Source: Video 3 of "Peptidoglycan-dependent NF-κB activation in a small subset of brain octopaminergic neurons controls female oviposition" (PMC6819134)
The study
The authors ask how bacterial peptidoglycan, a cell wall component, affects egg-laying in adult Drosophila females, and which neurons are involved. They study neurons that carry both pLB1 (a reporter for the immune regulator PGRP-LB) and Tdc2 (a marker of octopamine/tyramine neurons).

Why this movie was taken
It is the control for calcium imaging of dissected brains; a companion movie uses peptidoglycan instead. The brain of a 5-7 day-old female is pinned in Ringer's solution, and more Ringer's solution is added. GCaMP6s (brighter when calcium rises) is expressed only in pLB1+/Tdc2+ cells; the view is the VM III sub-cluster in the posterior brain, where the paper says a single such neuron is detectable. Single panel, spinning disk confocal, 20x air objective, one image every 2 s; 101 frames, so about 200 s if none were dropped. Colours appear to code intensity (blue low, red high), but no key is given. No clock or scale bar; the frame at which solution is added is not marked.

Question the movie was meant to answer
Does the GCaMP6s signal in this neuron change over time when control solution is added, and if so how?

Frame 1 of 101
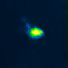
A single octopamine/tyramine neuron of the VM III sub-cluster sits alone here in an explanted female brain, its cell body well above background and a faint process leaving one side, probably the single primary neurite typical of insect neurons. No other cell lights up, which fits the paper's count of one pLB1+/Tdc2+ neuron in this sub-cluster. In *Drosophila*, Tdc2 makes tyramine, the precursor of octopamine, and octopamine promotes ovulation and egg-laying. Expression of the pLB1 reporter suggests that this neuron also makes PGRP-LB, an enzyme that degrades peptidoglycan and so dampens NF-κB signalling, which makes the neuron a candidate sensor of bacteria. When such a neuron fires, calcium enters through voltage-gated channels and GCaMP6s brightens within a second or so, then dims over seconds as calcium is cleared.

The control asks whether adding Ringer's alone, with its flow and mechanical disturbance, alters that calcium. At the start the GCaMP6s signal is strongest in the centre of the soma and weak in the neurite, probably because the thin process holds less indicator or lies partly out of focus. This is the starting level: one frame cannot separate resting calcium from ongoing activity or strong indicator expression, so only later change will be informative.

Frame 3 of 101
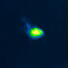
The neuron holds its calcium close to the starting level over these 4 s or so. GCaMP6s reads about 1% higher over the soma and a little more at its edge and at the base of the neurite, hardly beyond the scatter between neighbouring images. That is far too small to be evidence of firing. A strong burst would probably have shown, because GCaMP6s dims slowly enough to bridge the 2 s between images.

Quiet here does not mean silent. In many insect neurons spikes start out in the neurite and invade the soma only weakly, so single spikes or slow, regular firing could leave somatic calcium looking steady. The soma and neurite also keep their position and outline, so nothing suggests that the tissue has been disturbed yet, though whether Ringer's has been added by now is unknown.

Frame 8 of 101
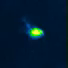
The neuron keeps its calcium steady for another 10 s or so: GCaMP6s stays at the same level in the soma and the neurite, with no transient. The slightly higher spots at the centre of the soma have faded a little by now without any matching change in the neurite, which supports reading them as noise.

A flat signal does not mean that calcium has stopped moving. Resting calcium in neurons is generally a balance, with slow leak into the cytosol offset by plasma-membrane pumps, exchangers and uptake into the endoplasmic reticulum. That balance probably holds here. A cell badly injured by the dissection would be expected to load with calcium progressively, and over these first 14 s or so there is no such climb, though a slower one could still emerge.

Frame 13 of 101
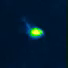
The neuron goes on holding its calcium steady for another 10 s or so, making about 24 s without a transient. GCaMP6s stays level in the soma and the neurite, differing only by flicker between neighbouring images, and there is still no slow climb of the kind expected from a damaged cell loading with calcium.

One refinement to the earlier point about weak somatic spikes: in cockroaches and locusts, many octopamine neurons of the ventral nerve cord (DUM neurons) are an exception, with excitable somata that fire full spikes and can pace themselves. If this brain neuron shares that property, which is not known from this movie, the flat somatic signal would argue more strongly against bursting. Slow, regular firing could still hide in a constant level. The soma also keeps its place and focus, so there is no sign yet of a disturbance from added Ringer's.

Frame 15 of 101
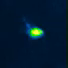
The neuron's calcium does not visibly change in the soma over these 4 s, bringing the quiet stretch to about 28 s. GCaMP6s there is lower by about 1%, close to the scatter between images. The far end of the neurite looks about a quarter dimmer above background from one image to the next, while its base barely changes. A drop that abrupt, in so faint a stretch of process, probably comes from image compression or a slight focus shift, so it gives no sign of a calcium signal travelling along the neurite.

The steadiness helps define what the companion peptidoglycan experiment would have to exceed. In other work on flies, peptidoglycan can act on such neurons through the immune pathway that ends in NF-κB, and any resulting change in excitability could lower calcium as well as raise it. This soma starts well above background, so a fall would probably be detectable too, and none of any size has appeared here. Whether that already includes a response to added Ringer's cannot be told, because the moment of addition is unmarked.

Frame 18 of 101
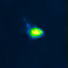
The neuron's calcium stays near its resting level for another 6 s, so about 34 s have now passed without a transient. GCaMP6s in the soma lies within about 1% of its start. The neurite is slightly fainter along its length: its far end has stayed dim and its base has slipped by about 6%. Because the soma barely dips with it, a small focus shift in the thin process, or image compression, explains this better than a fall in calcium.

Part of this quiet may come from the preparation. A dissected brain has lost the ascending and sensory input that would reach it in the intact fly, including any signals from the reproductive tract, so the neuron is probably left with local brain input and its own membrane properties. Low drive may also be normal for such cells: patch recordings from two octopamine/tyramine neurons of the fly's nerve cord that innervate the reproductive tract found few spontaneous spikes (PMC11327148). Steady GCaMP6s fits low drive of that kind, but slow, regular firing would look the same.

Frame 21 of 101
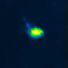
The neuron's calcium stays close to rest over these 6 s, extending the quiet stretch to about 40 s. GCaMP6s in the soma sits about 1% below its start, the lowest so far, and the neurite stays as faint as in the last note, so no signal enters the soma from it or leaves along it.

So shallow a dip is not evidence of falling activity. Bleaching of the indicator or a gradual fall in resting calcium would both dim the soma steadily, and the signal is already turning up slightly in the last image, though a very slow loss, or a slow rise in calcium offset by bleaching, could escape notice. The simplest reading is still that calcium entry and removal are balanced. Because the time of addition is unmarked, this remains a nearly stable level rather than proof that the neuron ignores added Ringer's.

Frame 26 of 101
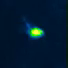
The neuron recovers from the shallow dip over these 10 s, and about 50 s have now passed without a transient. GCaMP6s rises by roughly 2% in the soma, a few percent at its edge and at the base of the neurite, and ends about 1% above its start. The displayed intensities probably understate change where the soma is brightest. The rise is shared by the cell's parts but remains small, so calcium drifting slightly up and a small focus shift are both possible.

If Ringer's has already been added, its composition predicts little response. Solution matching the bath should leave the potassium, sodium and calcium gradients across the neuron's membrane unchanged, so it should neither depolarise the cell nor alter calcium entry. What remains is flow, a small temperature difference or a tug on the tissue, any of which could act on mechanically or thermally sensitive channels if this neuron has them. The soma and neurite hold their place, so no tug is evident. The addition may equally still lie ahead, and the signal cannot decide between these.

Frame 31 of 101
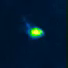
The neuron's calcium does not visibly change over these 10 s, bringing the quiet stretch to about 60 s. GCaMP6s in the soma stays within the flicker between neighbouring images, and the neurite keeps its faint signal and position.

A full minute now also says something about slower calcium signals. Neurons and other cells can release calcium from the endoplasmic reticulum in waves or oscillations that often repeat every few seconds to tens of seconds, for example downstream of modulatory receptors. Release large enough to fill the soma should have appeared by now if it recurred on that scale, so neither bursting nor large, regular store release is evident. Rarer events, or small ones confined to fine branches outside this view, remain possible.

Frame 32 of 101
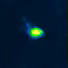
The neuron's calcium does not visibly change over this single 2 s step, so about 62 s have now passed without a transient. GCaMP6s reads very slightly higher at the centre and along one side of the soma, but the neurite stays as faint as before and the difference is no larger than earlier flicker.

A real burst would probably lift the signal through most of the soma, because calcium entering across the membrane spreads through a small insect cell body within about a second. It would also tend to outlast one image, since GCaMP6s releases calcium slowly. A patchy difference of this size fits noise or a minute focus shift better, though the start of a slow rise cannot be excluded until later images show whether it persists. Nothing here marks the addition of Ringer's.

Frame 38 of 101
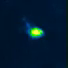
The neuron's calcium stays close to its resting level over these 12 s, so about 74 s have passed without a transient. GCaMP6s in the soma edges up by a little under 1%, to about 1.5% above its start, while the base of the neurite does not follow. The far end of the neurite partly regains the signal it lost earlier, again mostly in one abrupt step, so probably not through calcium.

A real calcium change, for instance if tonic firing quickened or slowed, should alter the indicator through the whole cell body, because calcium equilibrates across so small a soma within about a second. A difference this small fits noise, a slight focus shift or the first part of a slow rise, and only a continued trend would make it meaningful. The soma and neurite keep their position, so there is still no sign of when Ringer's is added.

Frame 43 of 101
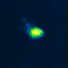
The neuron shows no transient over these 10 s, so about 84 s have now passed without one. GCaMP6s in the soma edges up by about another 0.5%, to about 2% above its start, while the base of the neurite stays slightly below its own. The signal is therefore not falling, and neither reduced firing nor bleaching dominates.

Holding calcium near this level has a metabolic cost. Neurons generally need ATP to run the sodium pump and the calcium pumps, and when ATP fails they depolarise and load with calcium. A rise of 2% over more than a minute is far smaller than such loading should produce, so the explanted cell is probably still energised, although its ability to respond is not tested here. If added Ringer's has already arrived, it has caused no abrupt change in the soma.

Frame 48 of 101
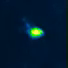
The neuron's calcium does not visibly change over these 10 s, bringing the stretch without a transient to about 94 s. GCaMP6s in the soma stays about 2% above its start, and the base of the neurite is level, so the slight upward creep has paused.

How much this excludes depends on the indicator. GCaMP6s binds calcium cooperatively, with half-maximal binding in vitro at roughly 0.15 µM, not far above typical resting levels in neurons. Its signal therefore rises steeply once calcium climbs above rest but falls less if calcium drops from an already low level. A large sustained rise in the soma should have been conspicuous, whereas a small fall is less firmly excluded. A 2% excess in displayed brightness would correspond to only a very small calcium rise, if it reflects calcium at all. Whether added Ringer's has reached the cell is still unknown.

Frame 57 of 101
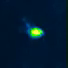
The neuron's calcium does not visibly change over these 18 s, so about 112 s have now passed without a transient. GCaMP6s in the soma flickers between images but stays about 2% above its start, with the edge of the cell body and the base of the neurite gaining slightly. The small excess has neither grown much nor gone away.

How soon an added solution could matter depends partly on the tissue around the cell. In flies, surface glia joined by septate junctions seal the brain and slow the entry of ions and large molecules, and neuronal cell bodies lie in the cortex just beneath. If dissection left that barrier intact here, the fluid around this neuron would be buffered against small differences in added Ringer's. That could contribute to the steadiness, but matching Ringer's should have little effect even through a torn barrier, and the time of addition remains unknown.

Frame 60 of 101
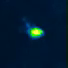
The neuron's calcium does not visibly change over these 6 s, so about 118 s have now passed without a transient. GCaMP6s in the soma shifts only by the flicker between neighbouring images and stays about 2% above its start, while its edge and the neurite base gain about 2%. No burst is under way, and any drift is very slow.

The length of this baseline matters for what the control can be compared with. Changing a neuron's excitability by switching on genes through NF-κB generally takes tens of minutes or more, because new RNA and protein must be made. A response to peptidoglycan within a recording this short would therefore probably need a faster route, such as immune-pathway proteins acting on channels or on second messengers without transcription. Over two minutes, the drift amounts to a few percent upward, so a fast, large fall would not be confused with it, at least in this cell. Whether these minutes include the addition of Ringer's remains unknown.

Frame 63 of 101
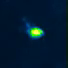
The neuron's calcium does not visibly change over these 6 s, so about 124 s have now passed without a transient. GCaMP6s at the centre of the soma varies only by the flicker between neighbouring images, and the neurite keeps its faint signal and its place.

What this says about the neuron's output is limited. Octopamine and tyramine are released when calcium enters at terminals and varicosities, which lie far from the soma and outside this view. Monoamine neurons commonly release some transmitter during slow tonic firing and much more during bursts. The steady soma therefore argues against burst-driven release, while low tonic release could continue unseen. Any effect of added Ringer's confined to the terminals would also be missed, and its time of arrival is still unknown.

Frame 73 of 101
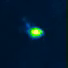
The neuron's GCaMP6s signal rises slowly over these 20 s, from about 2% to about 4% above its start, without any transient in the 144 s or so recorded. The centre and the edge of the cell body brighten together, the base of the neurite gains about 1%, and the surrounding tissue stays level, so the change belongs to the cell and not to the illumination.

A shared rise of this kind is what a small increase in resting calcium would give, because calcium crossing the membrane spreads through the soma within about a second. Slightly faster tonic firing, a greater leak, or slower pumping in the explant could each produce it. The soma has also shifted by about 2% of its width, so a little more of it may have come into focus. The gradual pace, over tens of seconds, is unlike a burst or store release. No jolt marks the arrival of Ringer's.

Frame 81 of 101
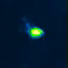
The neuron's GCaMP6s signal nearly holds its slightly raised level over these 16 s, so about 160 s have now passed without a transient. The soma stays about 4% above its start and the edge keeps its gain, while the base of the neurite rises by another 1.5%.

The lasting excess makes flicker an unlikely explanation for the whole of it, since flicker would average away over many images. A slight increase in tonic firing or calcium leak could produce this pattern, as could slow focus drift. Nothing resembles the broad, steep rise expected from a burst or large store release. Nor does the cell show sustained dimming, so there is no sign of falling activity or dominant bleaching, and no abrupt response can be tied to added Ringer's, whose arrival is still unmarked.

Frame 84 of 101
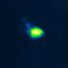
The neuron's GCaMP6s signal steps up slightly over these 6 s, still without a transient in the 166 s or so recorded. The soma gains about 1%, most of it in the final image, and now lies about 5% above its start; the edge gains about 2% while the centre holds. The excess has therefore not faded, which keeps a slow rise in resting calcium possible. A step this small between two images could also be focus, and further images are needed to show whether it lasts.

Calcium need not be the only thing changing in the cell. In *Drosophila* larvae, octopamine neurons carry autoreceptors that tune their own growth and output partly through cAMP, and GCaMP6s would miss such signalling unless it altered calcium. If this adult neuron has similar feedback, which is not tested here, it is not driving any large calcium swing. Nothing yet distinguishes a time before added Ringer's from a time after it.

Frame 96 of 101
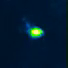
The neuron settles at a slightly higher GCaMP6s level over these 24 s, about 6% above its start in the soma, with about 190 s now passed without a transient. The rise finishes by about 172 s and the signal then stays level. The edge of the soma and the base of the neurite share it, the latter ending about 8% above its start. A small increase in resting calcium would fit, though slow focus drift would too.

No fall appears, as expected if the cell has no ligand to detect. In *Drosophila*, DAP-type peptidoglycan is recognised by PGRP-LC at the cell surface and PGRP-LE in the cytosol, which both signal through IMD to NF-κB; the drop in egg-laying depends on PGRP-LE in pLB1 cells and not on PGRP-LC (PMC5365318). Clean Ringer's should engage neither. The lack of a fall fits this but does not test it, because the cell's ability to respond has not been shown here, for example by depolarising it with potassium.

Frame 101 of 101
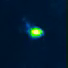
The neuron ends the recording with GCaMP6s level but a little above where it began, having shown no transient in about 200 s. Over these last 10 s the soma and the base of the neurite hold steady at about 6 to 7% above their start. Calcium therefore has probably not fallen at any point, and at most has drifted slightly up; movement of the soma by about 2% of its width leaves a focus effect possible.

With the movie complete, the unmarked time of addition matters less: if Ringer's was added at any point within it, neither its arrival nor the flow that came with it produced an abrupt response. An addition just before the end would have left little time for a slow one. Matching solution leaves the ion gradients unchanged and brings no peptidoglycan, which probably explains the absence of a marked change. A large fall in the companion movie would therefore be hard to blame on handling, bleaching or drift, if the imaging was the same, although this is one cell in one brain, without proof that it could still respond.

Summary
A single pLB1+/Tdc2+ neuron of the VM III sub-cluster showed no calcium transient for about 200 s, but its GCaMP6s signal crept up by about 6% in displayed brightness. GCaMP6s reports the balance between calcium entry, through voltage-gated channels during firing or by leak, and removal by pumps, exchangers and stores. In other work on *Drosophila*, octopamine promotes ovulation, and peptidoglycan detected through PGRP-LE and NF-κB in pLB1 cells reduces egg-laying (PMC5365318).

The soma was level for about 28 s, dipped by about 1% near 38 s (frame 20), then stood about 2% above its start from about 84 to 124 s (frames 43 to 63). It reached about 4% by 144 s (frame 73) and about 6% by 172 s (frame 87), then stayed level. The edge of the soma and the base of the neurite shared the later rise; the faint far end of the neurite did not. Ringer's matching the bath should leave ion gradients unchanged and bring no peptidoglycan, which probably explains the lack of a marked response. Slow firing or events at distant terminals could have been missed.

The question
The GCaMP6s signal changed only slightly and gradually: there was no transient and no sustained fall, but a slow rise of a few percent. Frames 1, 20, 63, 73, 87 and 101 show this best. In the companion peptidoglycan movie the same measure falls by about 28%, mostly within the first two minutes, so the two conditions go in opposite directions. Because the control does not dim, bleaching alone would not explain that fall if illumination was the same.

The movie answers partly. It excludes a large somatic change during the recording. It cannot separate before from after, because the addition is unmarked and no jolt betrays it. Without a colour key, displayed brightness cannot be turned into ΔF/F. It is also one cell, with no proof that it could respond.

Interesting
1. The soma brightens slowly and settles about 6% higher (frames 63 to 87). The brightening is clear; its cause is not. It could be a small rise in resting calcium or a slow focus change, since the soma moves by about 2% of its width and widens mainly along one axis. In the companion in vivo Ringer's movie the cluster also brightens by a few percent, partly in a step at a jolt. Measuring ΔF/F against a co-expressed calcium-insensitive red protein, in several brains with and without addition, would separate these.

2. The soma is well above background at rest and brightest at its centre. This could mean strong indicator expression, tonic firing or indicator in the nucleus. The pattern is certain, its cause is not. Tetrodotoxin or calcium-free solution would test for activity, ionomycin would show the remaining range, and a nuclear marker at higher magnification would locate the indicator.

3. The cell shows no large spontaneous transients for 200 s. Dissection may have removed its drive, or slow firing may not reach somatic calcium; two nerve-cord octopamine/tyramine neurons of the fly that innervate the reproductive tract also fire few spontaneous spikes (PMC11327148). Confidence in the absence is fairly high for bursts, low for single spikes. Patch recording with imaging, or imaging in an intact fly, would distinguish these.

